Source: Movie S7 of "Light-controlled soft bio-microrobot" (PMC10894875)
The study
The authors use living cells of the single-celled, flagellated alga Euglena gracilis (called "Ebots") as microrobots, and test how blue LED light (450 nm) of different intensities and durations affects their swimming and cell shape, including in confined spaces. Free-swimming cells average about 50 µm long and 9 µm wide.

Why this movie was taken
It compares a cell in a "3D" restricted PDMS microchannel without and with light irradiation (3000 lx according to the text). A polystyrene particle, described as 5 µm, sits in the channel as an obstacle. Channel dimensions are given inconsistently (5 µm wide and 7 µm deep, or 10 µm wide and 5 µm deep). The movie opens with a title card. Then two microscope views are stacked: top "Without light", bottom "With light", both labelled 40X, scale bars 10 µm. No fluorescent marker is described. The round body marked by a small yellow arrowhead is the obstacle; the dotted arrows are added annotations. No clock is visible in the supplied frames; frame interval and playback speed are not stated.

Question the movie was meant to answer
How does a Euglena cell behave, in position and shape, at an obstacle in a narrow channel, and does this differ between the two light conditions?

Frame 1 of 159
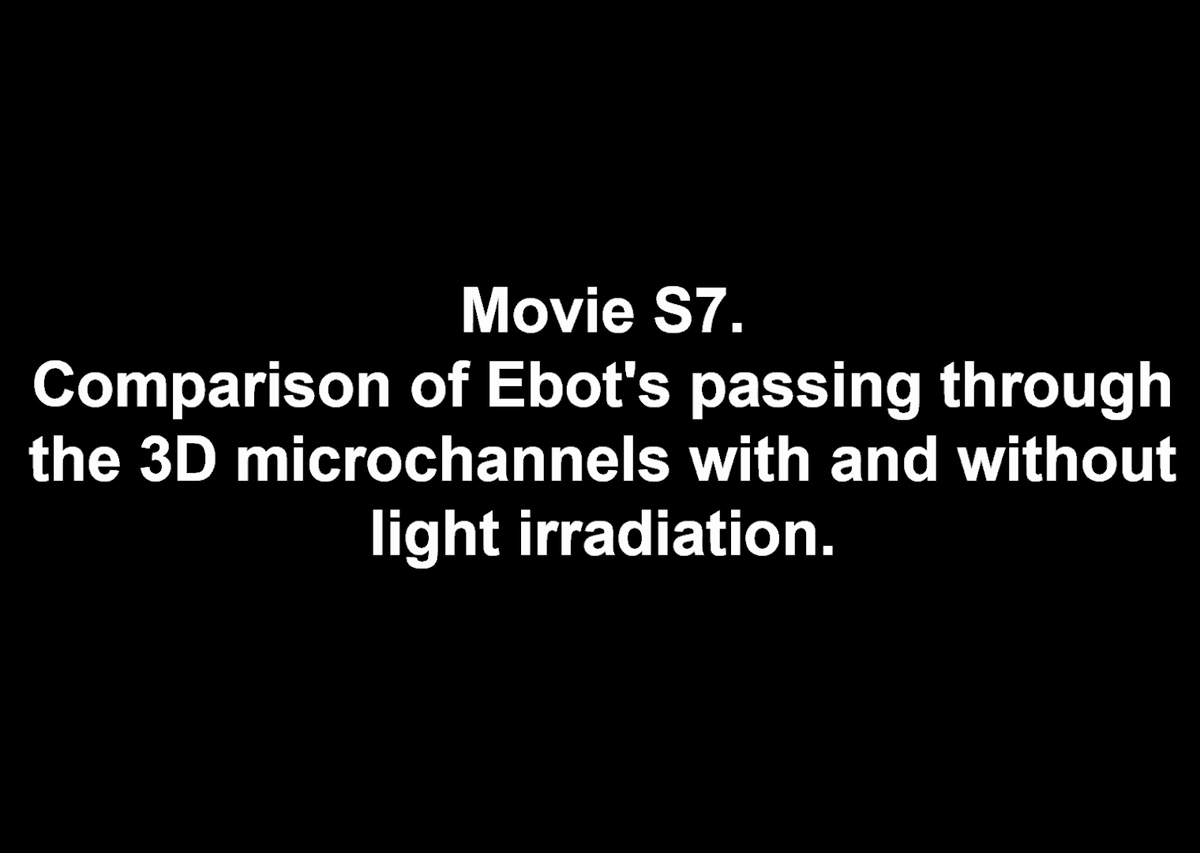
Euglena gracilis is a single cell with no rigid wall. Its surface is the pellicle, in which interlocking protein strips lie beneath the plasma membrane, lined by microtubules. A beating flagellum at the front pulls the cell forward while it rolls. In other work, sliding between neighbouring strips lets the cell round up, bulge and stretch (metaboly, or euglenoid movement), and this can drive crawling when close walls make flagellar swimming ineffective. Blue light is sensed by photoactivated adenylyl cyclase beside the flagellum, which makes cAMP and alters flagellar beating; strong light can also trigger rounding, by a route that is less well understood.

A free cell about 9 µm wide has to fit a channel of roughly 5 to 10 µm, so it is probably squeezed on most sides, and a 5 µm particle narrows the way further. The experiment asks whether the cell can pass, back away or reshape itself there, and whether irradiation shifts that choice. Passing could reflect body deformation, flagellar thrust or the particle simply being pushed along.

The movie has not yet shown a cell: this frame is only the title card, announcing passage with and without light, so starting shape, position and activity remain unknown.

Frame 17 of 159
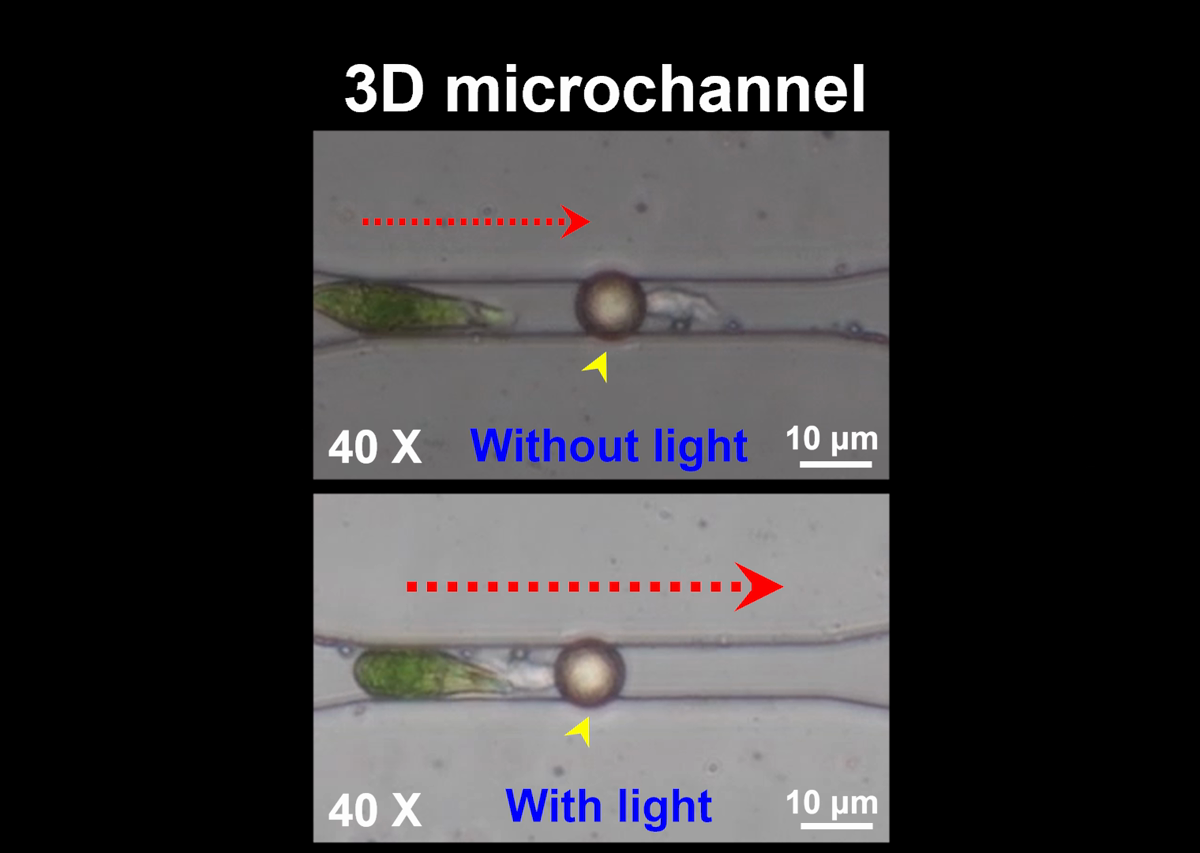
Each Euglena is now seen confined in the channel, facing an obstacle that leaves almost no way round. The green chloroplasts fill the wider part of each cell, while the end nearer the particle tapers and is paler. In the "with light" view, where no blue light is evident yet, the cell lies inside the channel, about 20 µm long and blunt at the far end, nearly filling the width, so it is much shorter than the typical free swimmer. The unlit cell is still at the flared mouth and partly out of view, so their lengths cannot be compared.

By the scale bar the particle is nearer 10 µm than 5 µm and spans a channel about 8 µm wide, so passage may require displacing it as well as deforming. Colourless material, perhaps debris or an emptied cell, adjoins the particle on the near side in the "with light" view and on the far side in the unlit view, so the two starting conditions differ.

The tapered end could be a narrowed front or the tail, as neither eyespot nor flagellum is clear. Movement and any light response cannot yet be judged.

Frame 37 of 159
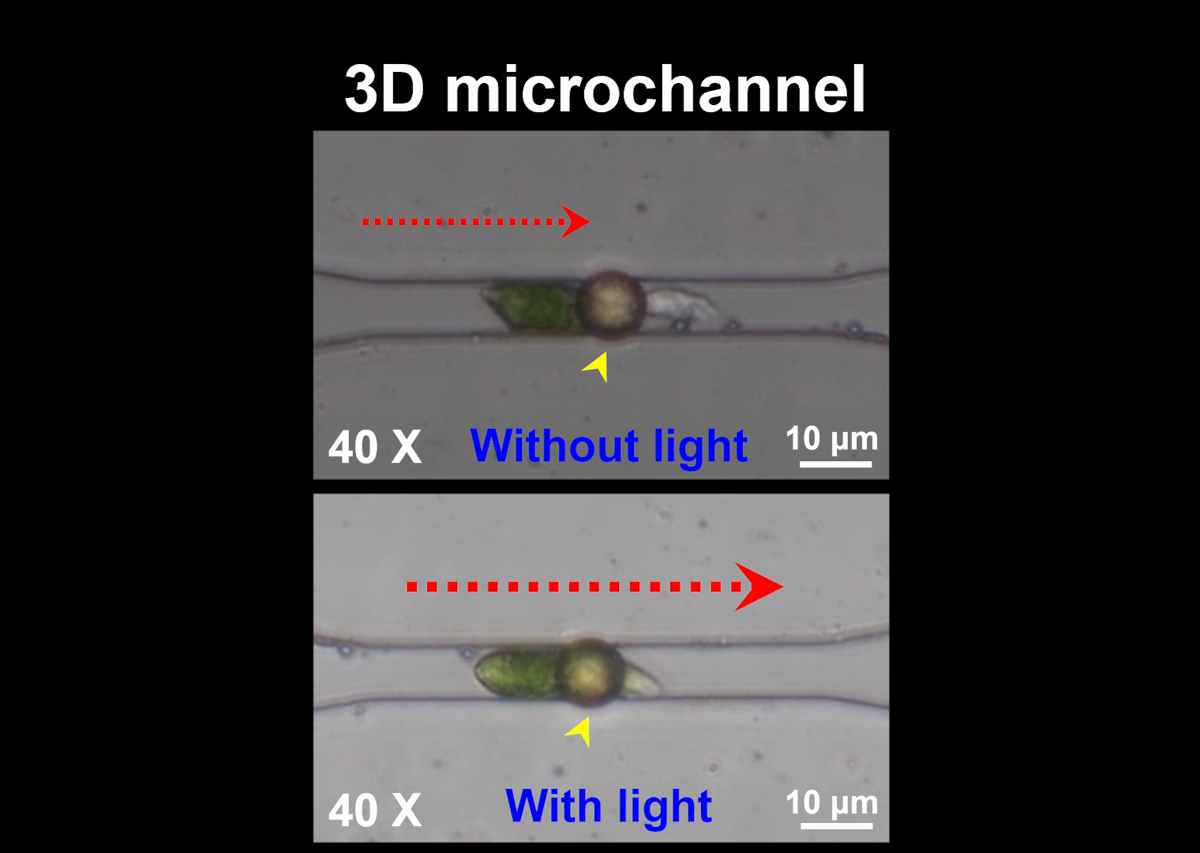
Both Euglena drive their tapered end up to the particle and work it past by changing shape, because the particle stays put instead of being pushed along. The unlit cell, about 31 µm long on arrival, spreads green-tinted material across the particle and pushes a small, faintly green tip 2 to 3 µm beyond it into the corner beside the colourless material. That tip lasts about seven frames. Then, almost at once, it is withdrawn, the particle loses its tint and the cell packs into a short, thick plug that ends with a pointed rear. The unlit cell therefore can reach the far side, but it pulls back before its body follows.

The cell in the "with light" view shows a reddish patch near its tapered end as it arrives, probably the eyespot, so it seems to lead with its front. It shortens abruptly against the obstacle, with no blue light evident, and probes: a pale tip appears beyond one side of the particle, is lost, appears on the other side, is lost again, then returns and extends about 5 µm while the body stays blunt behind.

Pellicle strips probably slide to narrow the leading part and widen the rest, with cytoplasm shifting forward; flagellar thrust may contribute. Both cells therefore probe at first, and the difference is that one tip holds. One cell per condition, with different starts, cannot yet assign this to light.

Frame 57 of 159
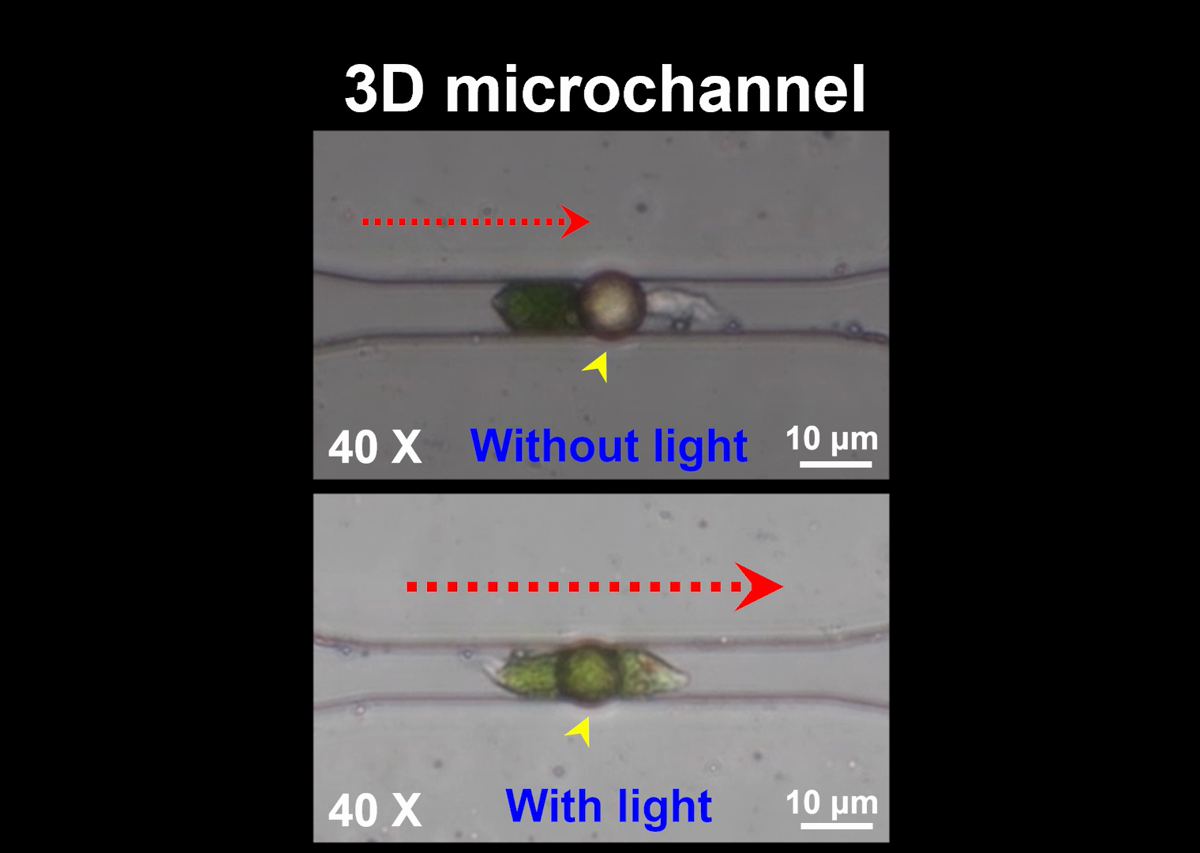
The Euglena in the "with light" view is now moving its cell body through the gap, while the unlit cell keeps changing shape without getting past. In the first, the front advances steadily by about 4 µm, and the far side fills from a pale tip to a wide, green lobe, so chloroplasts have crossed; about a quarter of the visible chloroplast area now lies beyond the particle. Green over the stationary particle joins this lobe to the shrinking rear, which changes from blunt to tapered and uncovers the colourless material behind it. Pellicle sliding is probably narrowing the rear and widening the front, driving cytoplasm through and perhaps wedging the lobe against the walls as an anchor. A reddish spot near the leading tip is probably the eyespot, supporting a front-first passage. No blue light has appeared yet, so this much needs no visible flash.

The unlit cell rounds its rear briefly, points it again, then shortens to about 13 µm. Green over its particle comes and goes, but none appears beyond it this time. It is active and has already reached the far side once, so its failure is not paralysis; a tighter gap remains as plausible as missing light.

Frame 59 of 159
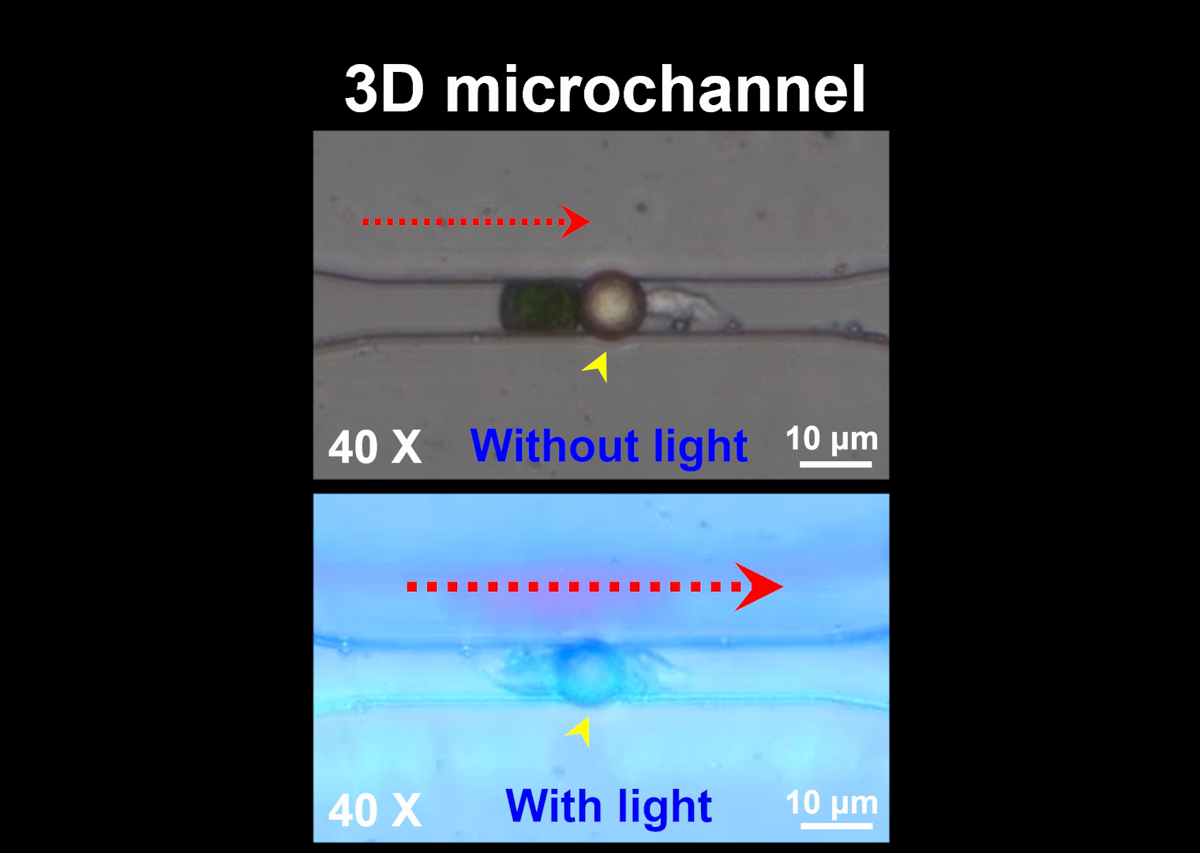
Blue light now floods the Euglena in the "with light" view, so its photoreceptors are only now visibly being stimulated, with the cell already straddling the obstacle. No blue exposure was evident while the front crossed, so that part cannot be credited to this stimulus, though unseen earlier exposure remains possible. Only about a quarter of the visible chloroplast area lay beyond the particle just before the flash, so most of the body still has to clear it. The cell's outline is nearly unchanged while the light is on, with a lobe beyond the particle and a tapered rear behind. Its green disappears because blue light swamps the image, not because chloroplasts bleached. In other work, light raises cAMP through photoactivated adenylyl cyclase fast enough to act within about a second (PMC13024336), and strong blue light switches swimming to spinning on the spot within 2 s (PMC5325543).

The unlit cell keeps deforming: its pointed rear flattens abruptly and it shortens by about 1 µm into a plug filling the channel. Pellicle sliding is probably drawing the tail in. It does not advance, so spontaneous metaboly is continuing without passage.

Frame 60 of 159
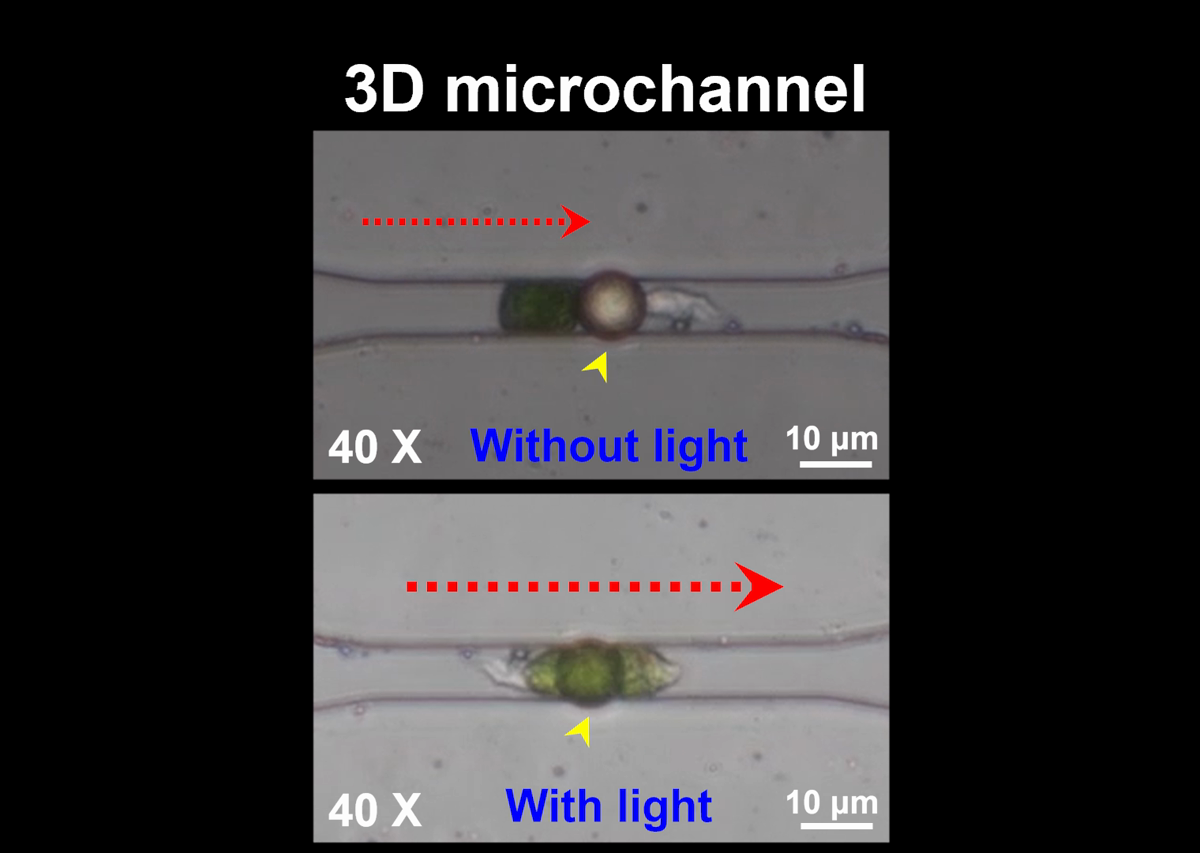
The Euglena in the "with light" view contracts across the obstacle as the blue light disappears. Its rear is drawn forward by about 4 µm and changes from tapered to rounded, while its leading tip pulls back by about 1 µm, so the cell shortens from about 27 to 22 µm. The chloroplast area behind the particle falls to less than half, and more green now lies over the particle, so cytoplasm has probably been pulled into the gap. Pellicle strips probably slid to shorten and thicken the cell, and because the front stays beyond the obstacle as a broad lobe, the contraction brings the rear up to it. A reddish patch in that lobe still fits an eyespot at the front.

The contraction follows the flash directly, which fits light-triggered metaboly: in the same study's obstacle-free channel, cells shortened at all six blue exposures, sometimes while the light was still on. One event here could still be spontaneous, as sudden shortening was seen in this cell before any blue light.

Colourless, crumpled material is now uncovered behind the green rear. The chloroplasts are green again, confirming that the blue light masked their colour. The unlit cell remains a short plug, essentially unchanged.

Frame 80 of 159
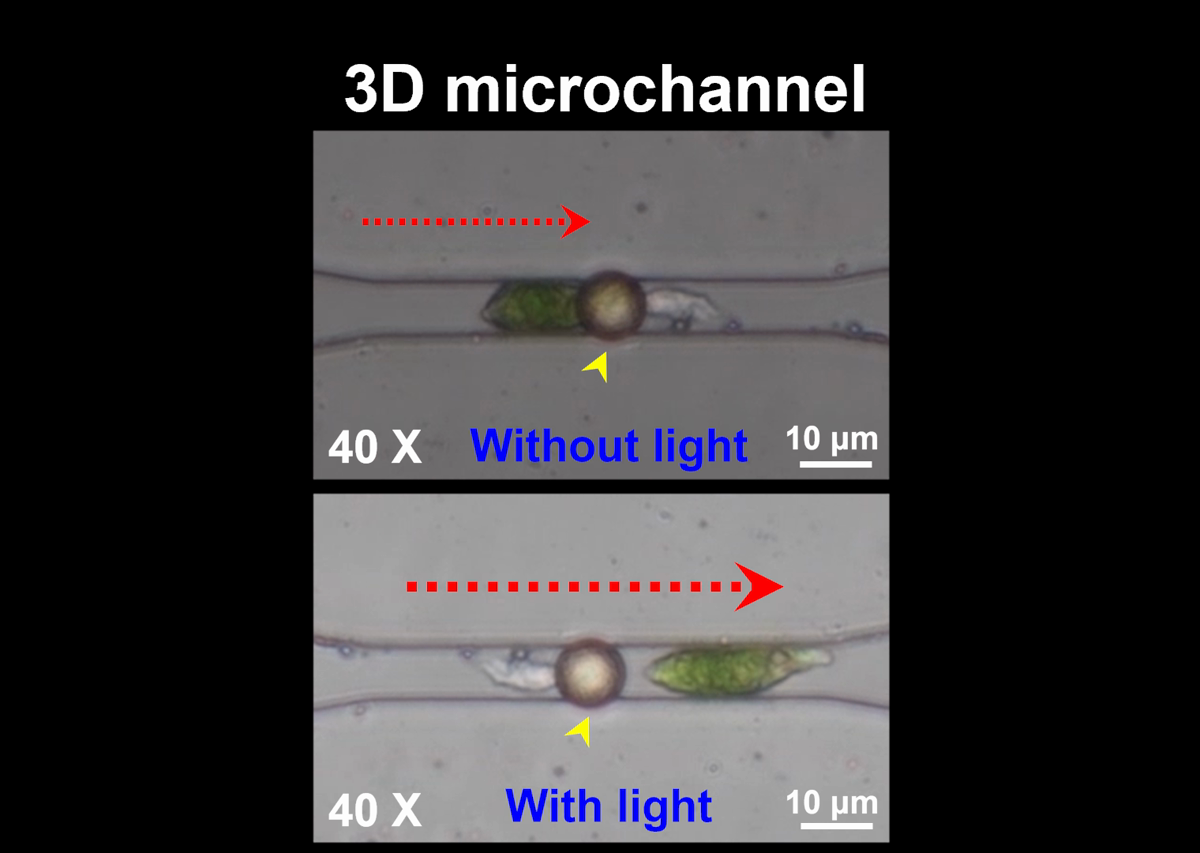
The Euglena in the "with light" view has squeezed completely past the particle. Its tip advances about 17 µm over the first half of the interval and only about 4 µm afterward, leaving the roughly 26 µm cell some 3 µm clear of the obstacle. The particle stays in place and loses its green tint as the rear pulls off, so the cell passed by deforming. Pellicle sliding probably re-extended the body that had just contracted, with wall grip or flagellar thrust adding force: contracting the rear up to the obstacle and then extending the front would move the cell one step forward. The reddish patch at the base of the slender, pale leading tip strengthens the front-first reading.

The crumpled material stays behind on the near side of the particle.

The tip moves at roughly ten times its pace just before the blue flash, and this follows at once on the contraction. That fits stimulation, but less resistance as the rear entered the gap could also explain it, and one passage cannot separate the two.

The unlit cell lengthens backward by about 4 µm, shortens, then slowly lengthens again. Green tints its particle but not the far side, so metaboly there still yields no passage.

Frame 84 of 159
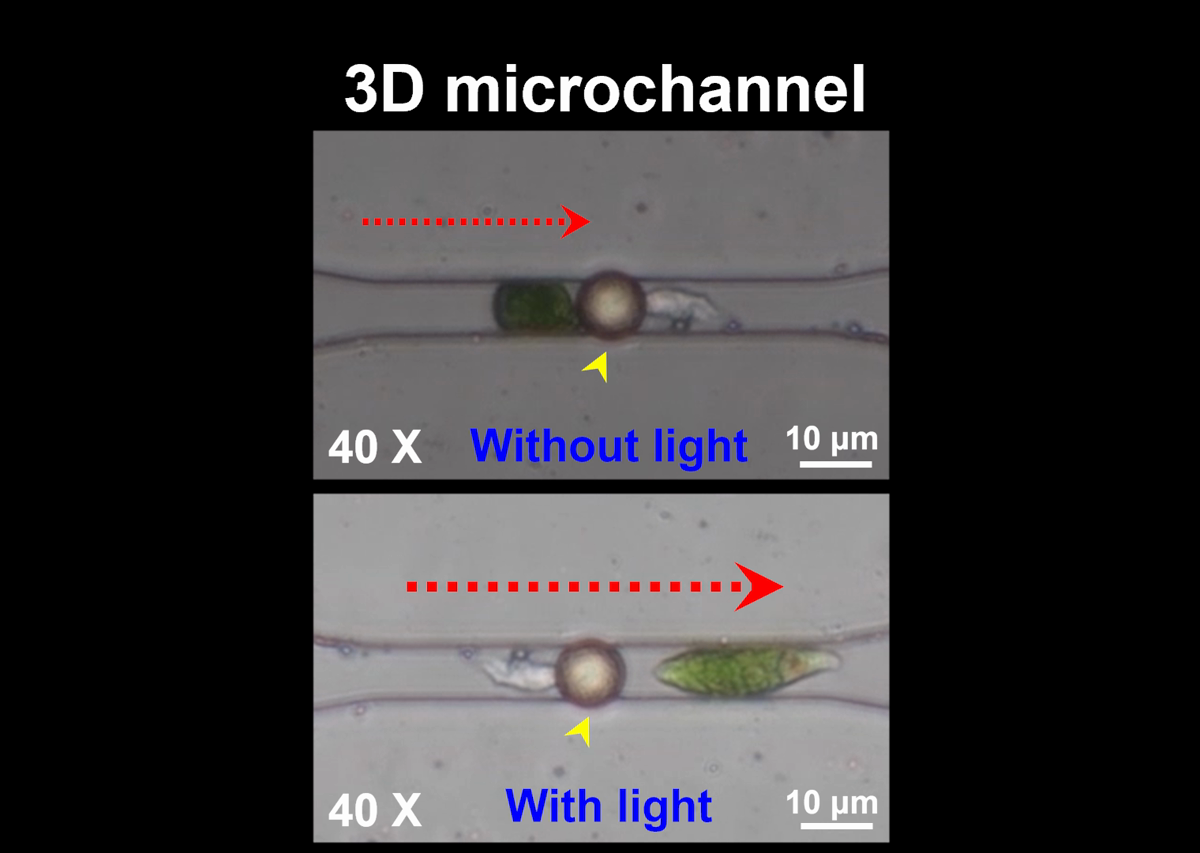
The unlit Euglena now pulls its leading part back from the obstacle and rounds into a compact plug, ending this attempt to pass. Its pointed rear is drawn forward by about 2 µm; then, abruptly, the front withdraws, the particle loses its green tint and the cell is about 12 µm long with a rounded rear. The sequence resembles its first withdrawal: cell material overlaps the particle, then leaves it as the body rounds, although in this attempt nothing green shows on the far side. Reverse sliding of pellicle strips probably drew both ends in. The darker green fits chloroplasts packed into a shorter, perhaps deeper body. Rounding here has no visible blue stimulus, so it may be spontaneous or contact-induced metaboly.

The Euglena in the "with light" view creeps about 1.3 µm farther from the particle, rear and tip moving together. Its slender front broadens into a smoother taper, probably as the pellicle relaxes after squeezing, though rolling could change its profile too. This slow drift gives no sign of a strong swimming thrust.

